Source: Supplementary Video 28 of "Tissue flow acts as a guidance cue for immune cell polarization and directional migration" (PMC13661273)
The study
The authors examine how EM cells, the first immune cells of the Xenopus laevis embryo, travel from their origin, the anterior ventral blood island (aVBI), through unwounded tissue, using cultured explants and living embryos.

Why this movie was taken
It is part of the tests in whole embryos whose elongation is genetically disturbed. An aVBI explant from a donor labelled throughout with fluorescent dextran was grafted onto the aVBI region of an unlabelled host. Left panel: control (wild-type) host. Right panel: host injected with mRNA for DD1, a dominant-negative Dishevelled used to block convergent extension. Fluorescence is shown inverted, so labelled donor tissue and EM cells are black on a pale background. Hosts were anaesthetised and imaged by confocal microscopy (10x, z-stacks at 25 µm steps), one frame every 9 min, from 0 to 1188 min on the printed clock. Scale bars 200 µm. The two embryos are not oriented identically, so overall directions are not directly comparable.

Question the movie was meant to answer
How do labelled EM cells move through the host embryo over time, and does this differ between control and DD1 hosts?

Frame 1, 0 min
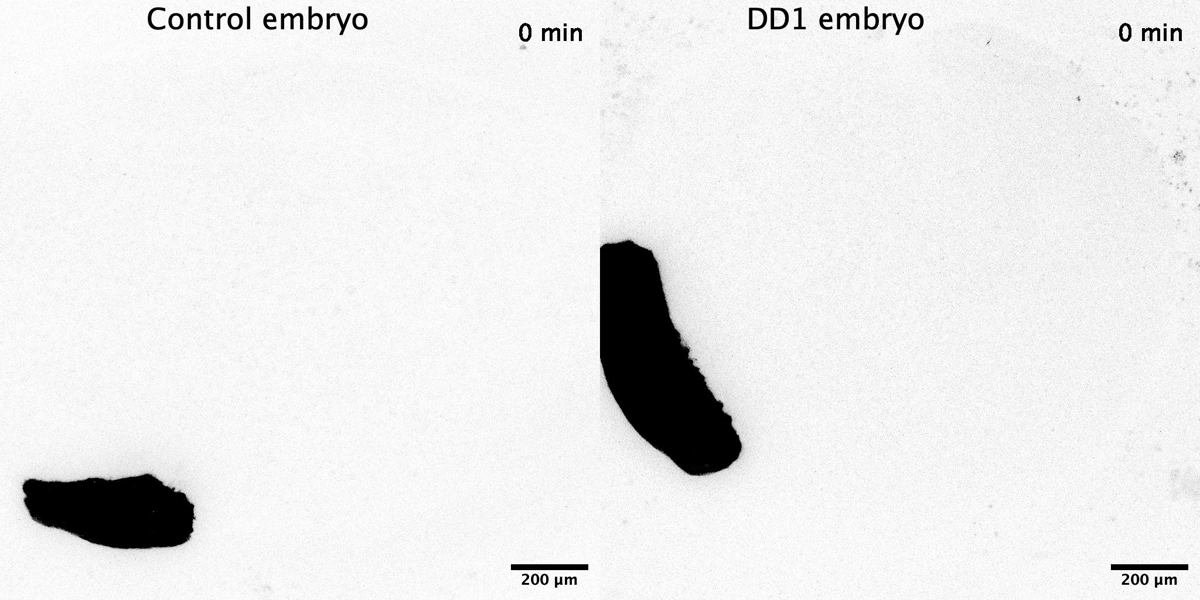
The aVBI is the patch of anterior ventral mesoderm that produces the Xenopus embryo's first myeloid cells. From other work, these cells begin colonising the embryo in the late neurula, at about stages 19–20, well before a functional vasculature exists [PMC13607135]. They disperse individually until they are scattered through the body, where they respond to wounds and can act as early phagocytes. The dextran fills every donor cell and is too large to pass through gap junctions, so a labelled cell found in host tissue must have come from the graft. It does not mark myeloid identity, however: an EM cell has to be recognised by its leaving the graft and migrating alone.

The hosts differ in how their tissues elongate. DD1 disrupts the Dishevelled signalling that lets cells intercalate and lengthen the body axis, so the comparison asks whether EM dispersal depends on that elongation, while the donor cells themselves do not carry DD1.

Dispersal has not visibly begun. In both hosts the donor tissue is one compact mass, with no clearly separate labelled cells beyond it. Small bumps along part of each margin are probably individual cells bulging at the border, though not necessarily EM cells. The DD1 graft looks larger and runs out of the field, so raw numbers of emigrants will not compare directly.

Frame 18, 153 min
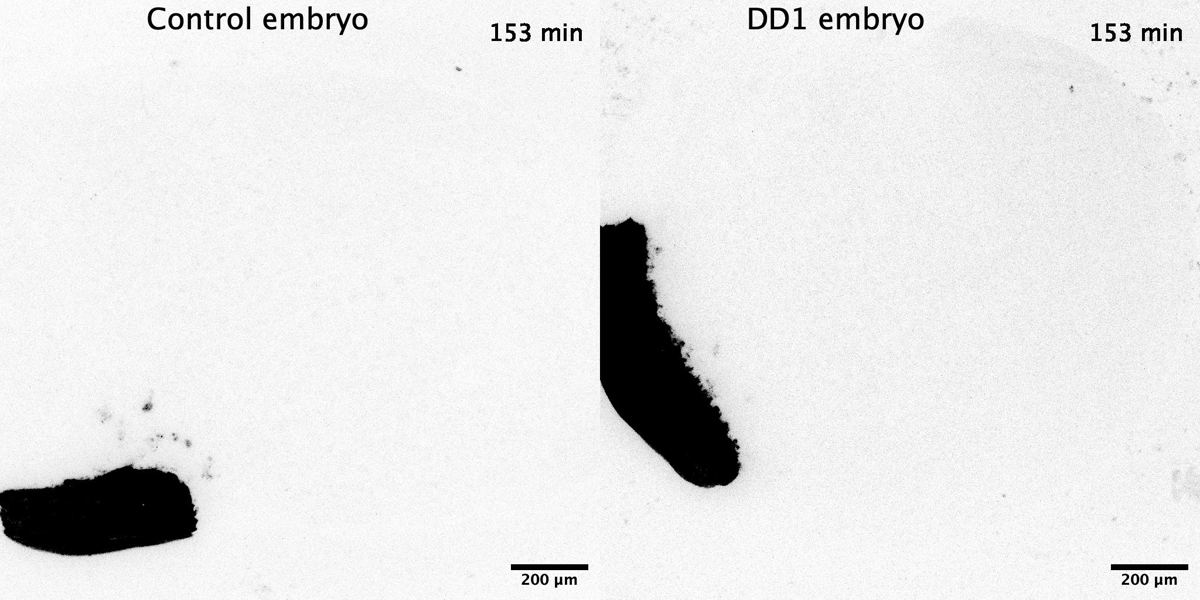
Individual donor cells have begun leaving the graft in both hosts, and so far they are further along in the control. There, faint labelled cells appear beyond one margin within the first hour. By 153 min roughly ten separate spots lie in host tissue, the farthest about 150 µm out, having advanced at roughly 1 µm/min. They are spaced apart and keep some label-free tissue between them, as expected of EM cells migrating singly rather than a sheet spreading. Several darken as they advance, probably because they rise from deeper tissue toward the epidermis, although uneven focal sampling could do the same.

In the DD1 host, the bumpy margin roughens first. Only a few faint cells then detach, remaining within about 80 µm, so release is not blocked. The delay could reflect the altered host tissue or differences in graft healing or stage.

In both hosts cells leave mainly from one side while the opposite margin stays smooth, hinting at local guidance or permissiveness. The control graft also lengthens and shifts, perhaps with host growth, so part of the displacement may be passive.

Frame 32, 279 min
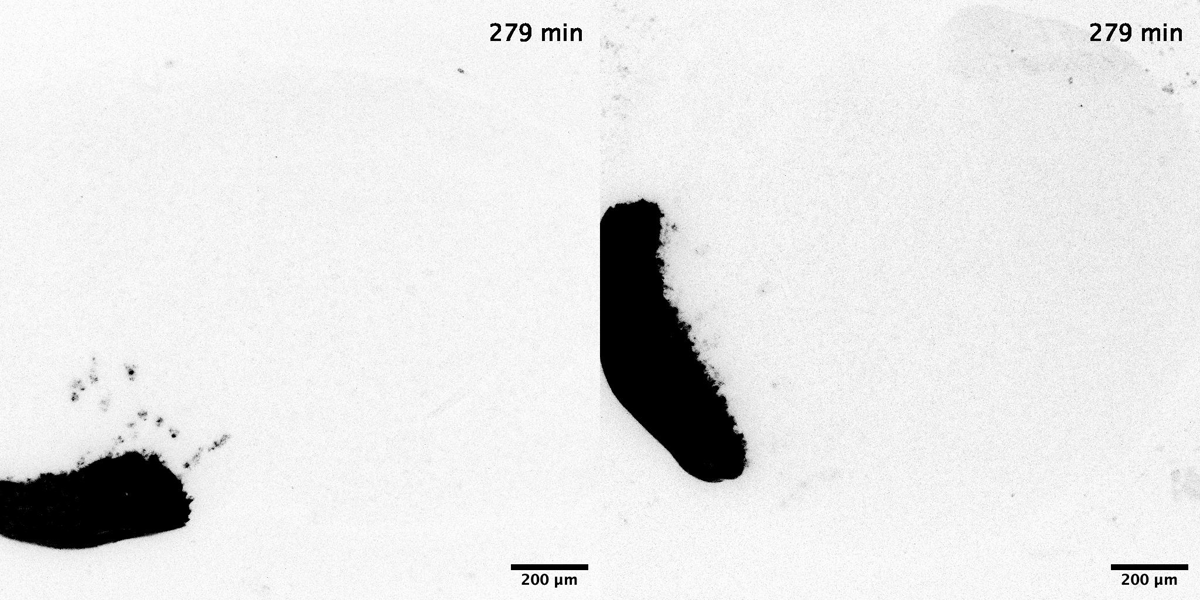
EM-like cells keep dispersing in both hosts, and the difference now looks more like how many cells get out than whether a cell can crawl. In the control, more than a dozen donor cells fan away from one margin. The front ones have advanced about 100 µm (0.8 µm/min) to roughly 250 µm from the graft. They diverge rather than keep a common heading, and some line up in a short file at the graft corner, perhaps following a shared path. The graft shifts slightly the same way, so part of this advance may be passive.

In the DD1 host far fewer have detached, yet the leaders are nearly as far out. One cell off the ragged margin covers nearly 200 µm, about 1.5 µm/min, and lies about 210 µm away. Beyond the graft's tapered end a second exit opens: from about 235 min a faint streak, probably several cells in file, extends into host tissue, and its leading body reaches roughly 215 µm from the graft. DD1 tissue is therefore passable; entry or release may be limiting. The first cell darkens, then fades, which weakens my earlier idea of cells rising toward the epidermis and favours uneven depth sampling. It also means that faint emigrants are easily missed.

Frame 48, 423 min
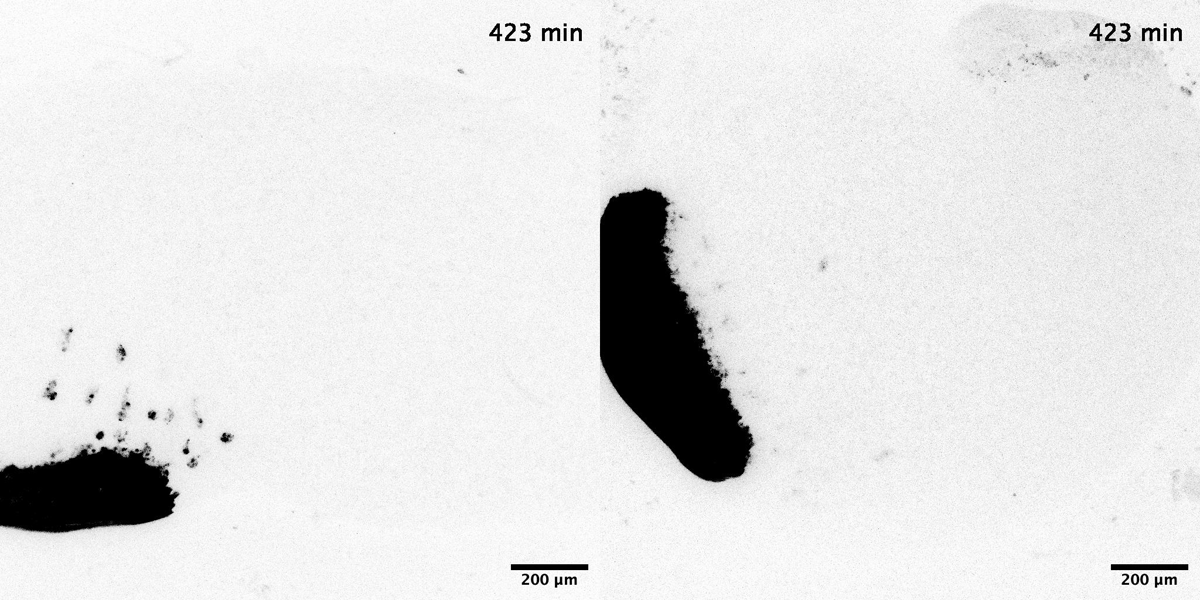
The control EM-like cells are now spreading apart more than they are moving outward. The front group opens up, the file at the graft corner separates (which weakens my shared-path idea), and about fifteen cells space out fairly evenly. In fly haemocytes, repulsion on contact produces such even spacing [PMC4398973]. Here, however, one pair behind the leaders does the opposite: two bodies lying separately at 351 min draw together and touch by about 423 min. Many cells stretch away from the graft. One front cell appears to send a thin process ahead around 378 min, and by 423 min its body sits near where the tip was, as expected of active crawling.

Front control cells advance only about 0.4–0.7 µm/min, partly matched by the graft's own shift of roughly 40–50 µm.

In the DD1 host the lead cell dawdles between about 320 and 380 min, then resumes. It nets about 1.2 µm/min and, at roughly 350 µm, has passed the farthest control cell (about 310 µm). The leader beyond the graft's tapered end is almost level with it, at about 340 µm. Several faint cells now stand just off the ragged margin, but few have gone farther, so reduced release or entry still fits better than impaired crawling. The specks in the distant host patch have no visible track from the graft, so I do not count them.

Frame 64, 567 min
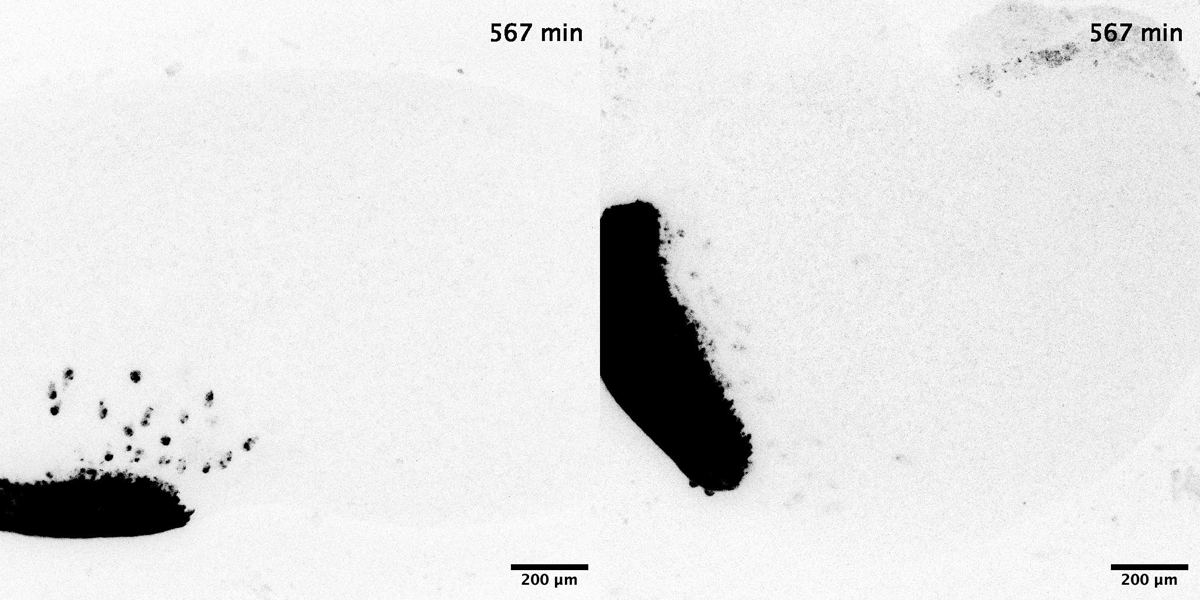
Net spreading in the control host has stalled, although release and crawling continue. The graft and the EM-like cells drift together by about 60 µm, opposite to the earlier shift, probably as the host straightens or rolls. Relative to the graft, one leading cell just keeps pace and another loses about 50 µm of its lead. A cell on the flank moves against this drift, gaining about 120 µm (0.8 µm/min), so individual cells are still crawling actively. About twenty cells are now out, and new ones separate near the graft corner. The pair that drew together earlier merges into one dark spot until about 486 min, then resolves into two bodies again. This is two neighbours meeting and starting to part, not a division, and they remain side by side rather than recoiling.

In the DD1 host, the faint lead cell keeps its heading until about 504 min, then turns sharply, moving about 1.5 µm/min along the graft's length, and ends roughly 440 µm away. It has changed course without losing motility. The leader beyond the tapered end barely moves, staying at about 380 µm. More faint cells line the ragged margin, but most remain close, so sparse exit still separates the hosts better than crawling speed. The reversed drift makes host growth a weaker explanation for the control graft's earlier shift.

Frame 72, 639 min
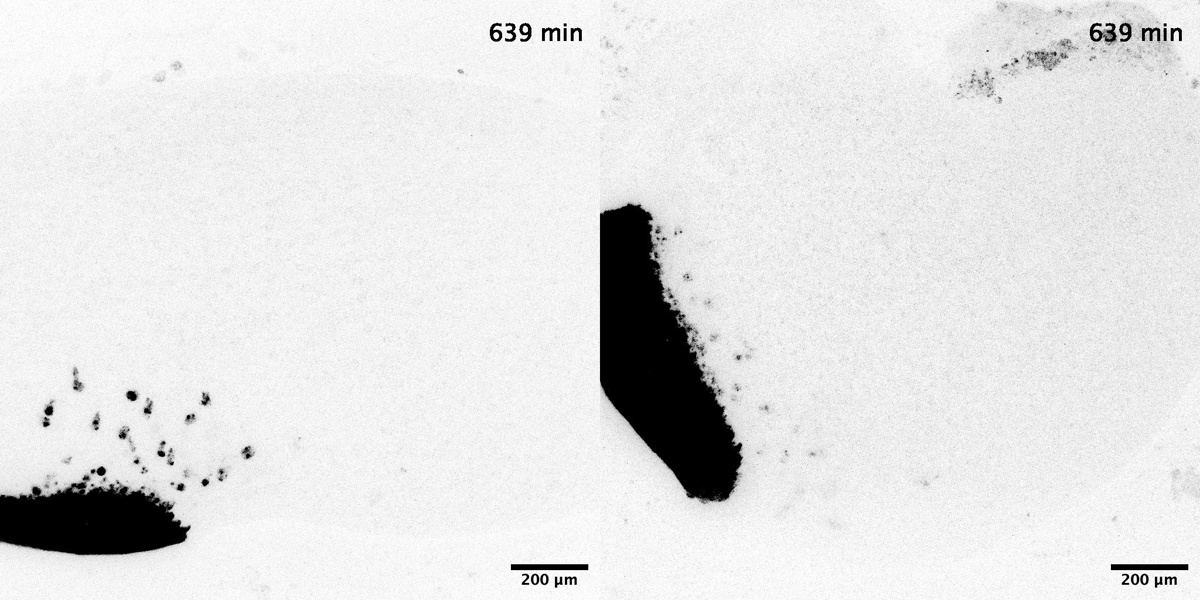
The control EM-like cells keep crawling, but the population barely expands. The graft drifts a further 45 µm or so in the same direction as before, and most cells are carried with it, holding their distance or gaining up to about 40 µm. One mid-field cell goes against the drift and gains nearly 70 µm (about 0.9 µm/min). A leading cell stretches outward at 639 min, probably extending a protrusion, while its neighbour rounds and loses a little ground. Such mixed behaviour suggests individually exploring cells without a strong shared cue.

In the DD1 host, exit is catching up. Roughly ten faint cells now stand clear of the margin, up to about 110 µm away, although the graft edge also recedes about 25 µm, exaggerating the gap. Beyond the graft's tapered end, the leader of the second stream resumes after its long pause and travels about 95 µm (1.3 µm/min), reaching roughly 480 µm. The cell that led from the ragged margin is too faint to follow confidently. Release therefore looks delayed and sparse rather than blocked, and motility remains intact.

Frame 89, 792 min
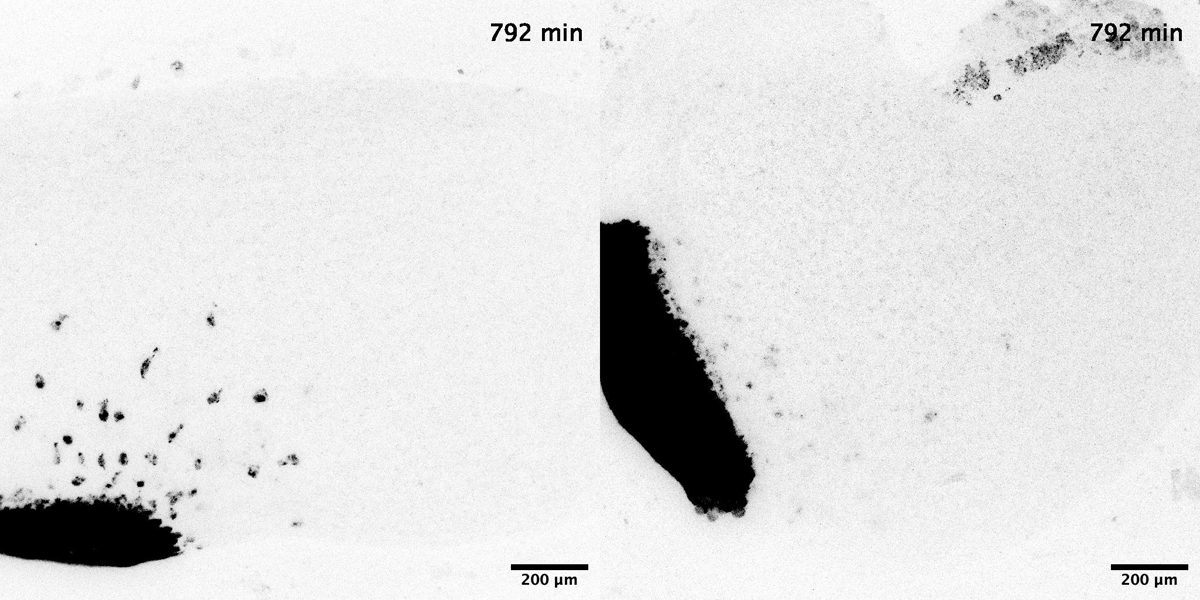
The control population has resumed expanding, fed by a new round of release. More than thirty donor cells are now clear of the graft, and the front lies about 510 µm away, up from about 290 µm. Graft drift explains only about 30 µm. The leaders move intermittently: one pauses between about 693 and 738 min, then covers roughly 90 µm within 27 min, while another becomes a spindle about 70 µm long and slows, showing that elongation need not mean faster travel. The pair that had lain side by side finally separates, from about 40 µm at 657 min to about 130 µm at 729 min; repulsion is possible, but such a slow parting is weak evidence for it. Behind them, fresh emigrants form a spaced row. The earlier stall was thus a pause.

In the DD1 host, one far cell now runs faster than the control leaders. It is already about 610 µm out when it becomes clear at 684 min, perhaps the earlier margin leader reappearing, and it covers about 300 µm (2.8 µm/min) to reach some 720 µm. The tip-side leader goes out until about 711 min, then turns and crosses back, netting about 170 µm. Near the graft, however, visible cells remain few and faint, and the graft advances about 40 µm toward them, narrowing the gap. Sparse exit or entry therefore remains likelier than lost motility, although poor depth sampling could hide cells.

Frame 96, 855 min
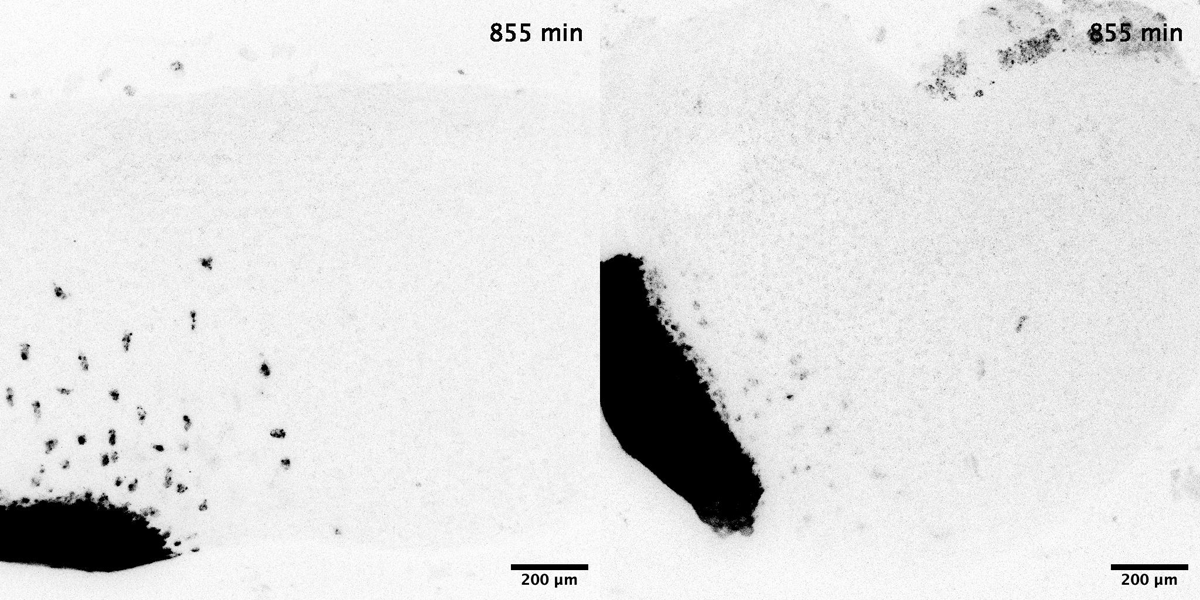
The control EM cells have entered their fastest phase so far, and the front advances by active crawling because the graft margin barely moves. The lead cell covers about 145 µm (2.3 µm/min), reaching roughly 660 µm from the graft. A likely single cell behind it stalls until 810 min, then runs nearly 200 µm in 45 min while stretched along its path. The earlier spindle shortens, waits, and moves again around 837–846 min, so stop-and-go movement continues. The fresh row of emigrants opens into an even scatter, while one flank cell moves along the embryo's edge rather than outward.

In the DD1 host, two distant cells match this motility: one turns while covering roughly 180 µm, and the other backs up until 810 min, then reverses and travels about 110 µm (2.5 µm/min). It lies near 800 µm, beyond the control front. Near the graft, faint cells spread modestly, partly carried by graft drift. DD1 tissue is therefore passable; fewer visible emigrants remain the main difference. Faster movement in both hosts suggests maturation of the cells or their surroundings.

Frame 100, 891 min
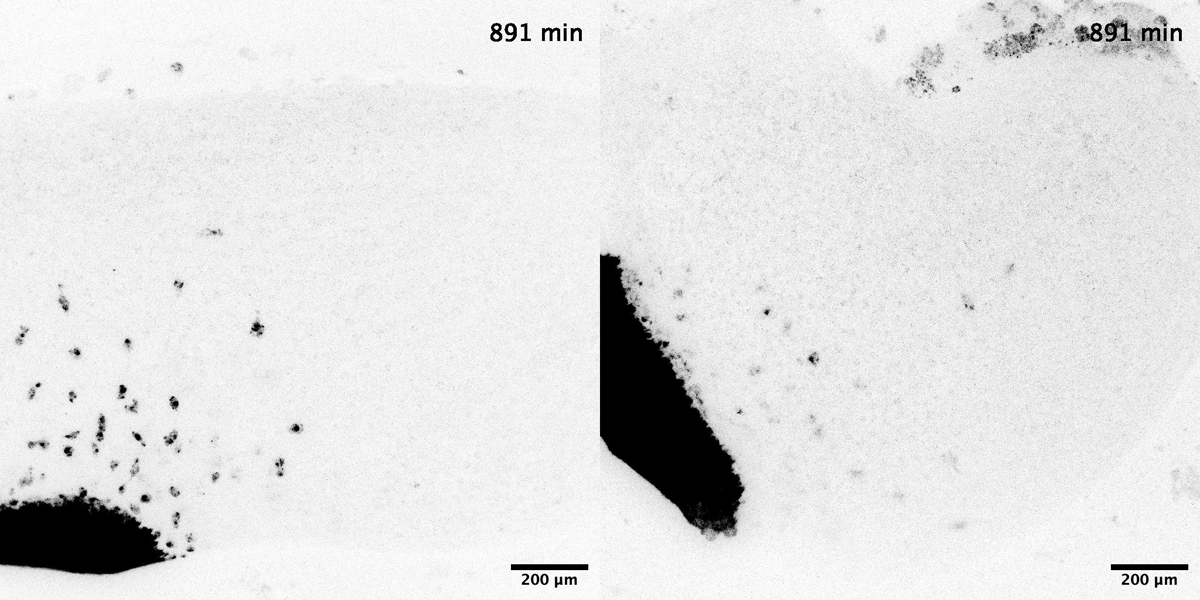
The EM cells in both hosts are in a fast crawling phase, made of short runs and stops. In the control, one outer cell covers about 110 µm in 18 min (6 µm/min), then halts. The leader reaches roughly 750 µm from the graft, fading and stretching sideways, while the cell behind it gains nearly 100 µm. Another stretches repeatedly without advancing, and further cells separate at the graft corner, so release continues.

The DD1 graft recedes about 55 µm, but two nearby donor cells keep pace with it and the faint texture of the surrounding host tissue shifts sideways by a similar 65–70 µm, so this is passive host drift. The two distant cells, separately followed, travel about 145 and 175 µm on parallel paths (4–5 µm/min), and the leader is now near 880 µm. They move mostly across the direction of the drift, and about 140–155 µm remains when it is subtracted. Their shared heading therefore suggests a common cue or tissue texture rather than tissue carrying them. Nearer the graft, a dumbbell-shaped body compacts as its close neighbour moves off, possibly contact followed by repulsion.

More DD1 cells are now clear of the graft, but sparse exit, rather than poor crawling, remains the likelier deficit.

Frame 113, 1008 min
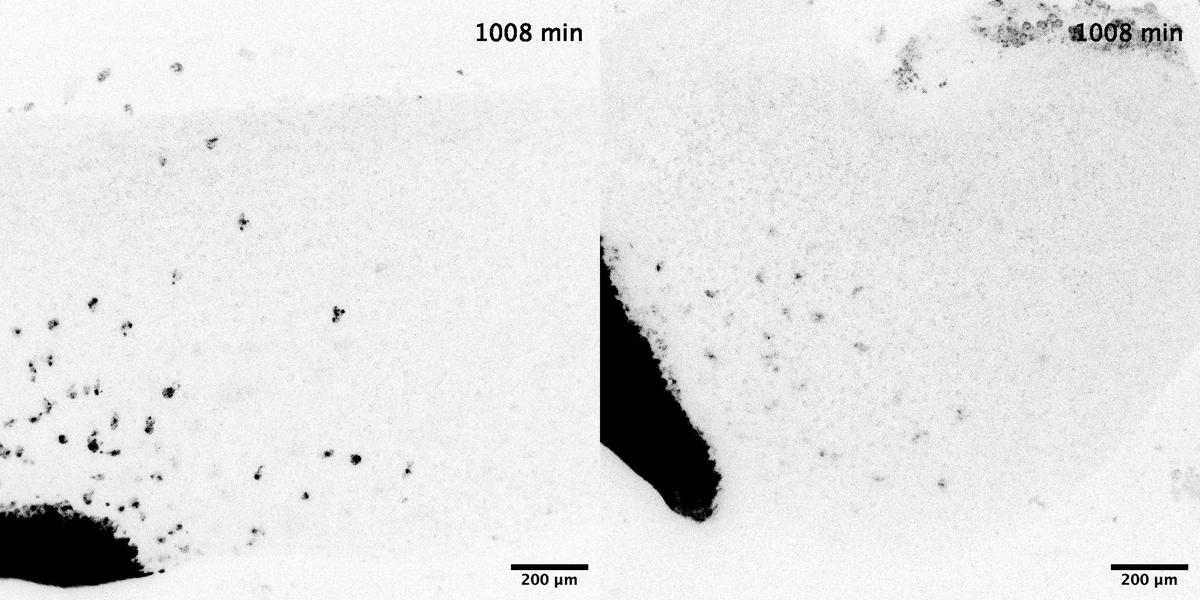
The control EM cells are now colonising host tissue well beyond their source, through sustained individual crawling. One outer cell covers about 315 µm and another about 275 µm in 117 min (2.3–2.7 µm/min), while the leader pauses, resumes and reaches about 1 mm from the graft. The graft shifts about 60 µm, mostly sideways to this outward movement, so drift explains little of it. A second group spreads along the embryo's flank: neighbouring cells separate and the farthest reach more than 700 µm from the graft tip, filling another sector of tissue rather than following one heading.

In the DD1 host, roughly thirty separate cells are now visible, widely spaced and mostly faint, against nearly fifty in the control. The host tissue drifts about 75 µm sideways, carrying graft and cells together, but one flank cell still travels about 120 µm in 54 min. The emergence of more cells, most clearly from 954 min, makes delayed exit or entry likelier than a lasting shortage, although better depth sampling could contribute. The distant pair does not sustain its run: one cell probably stalls, and both become too faint to follow.

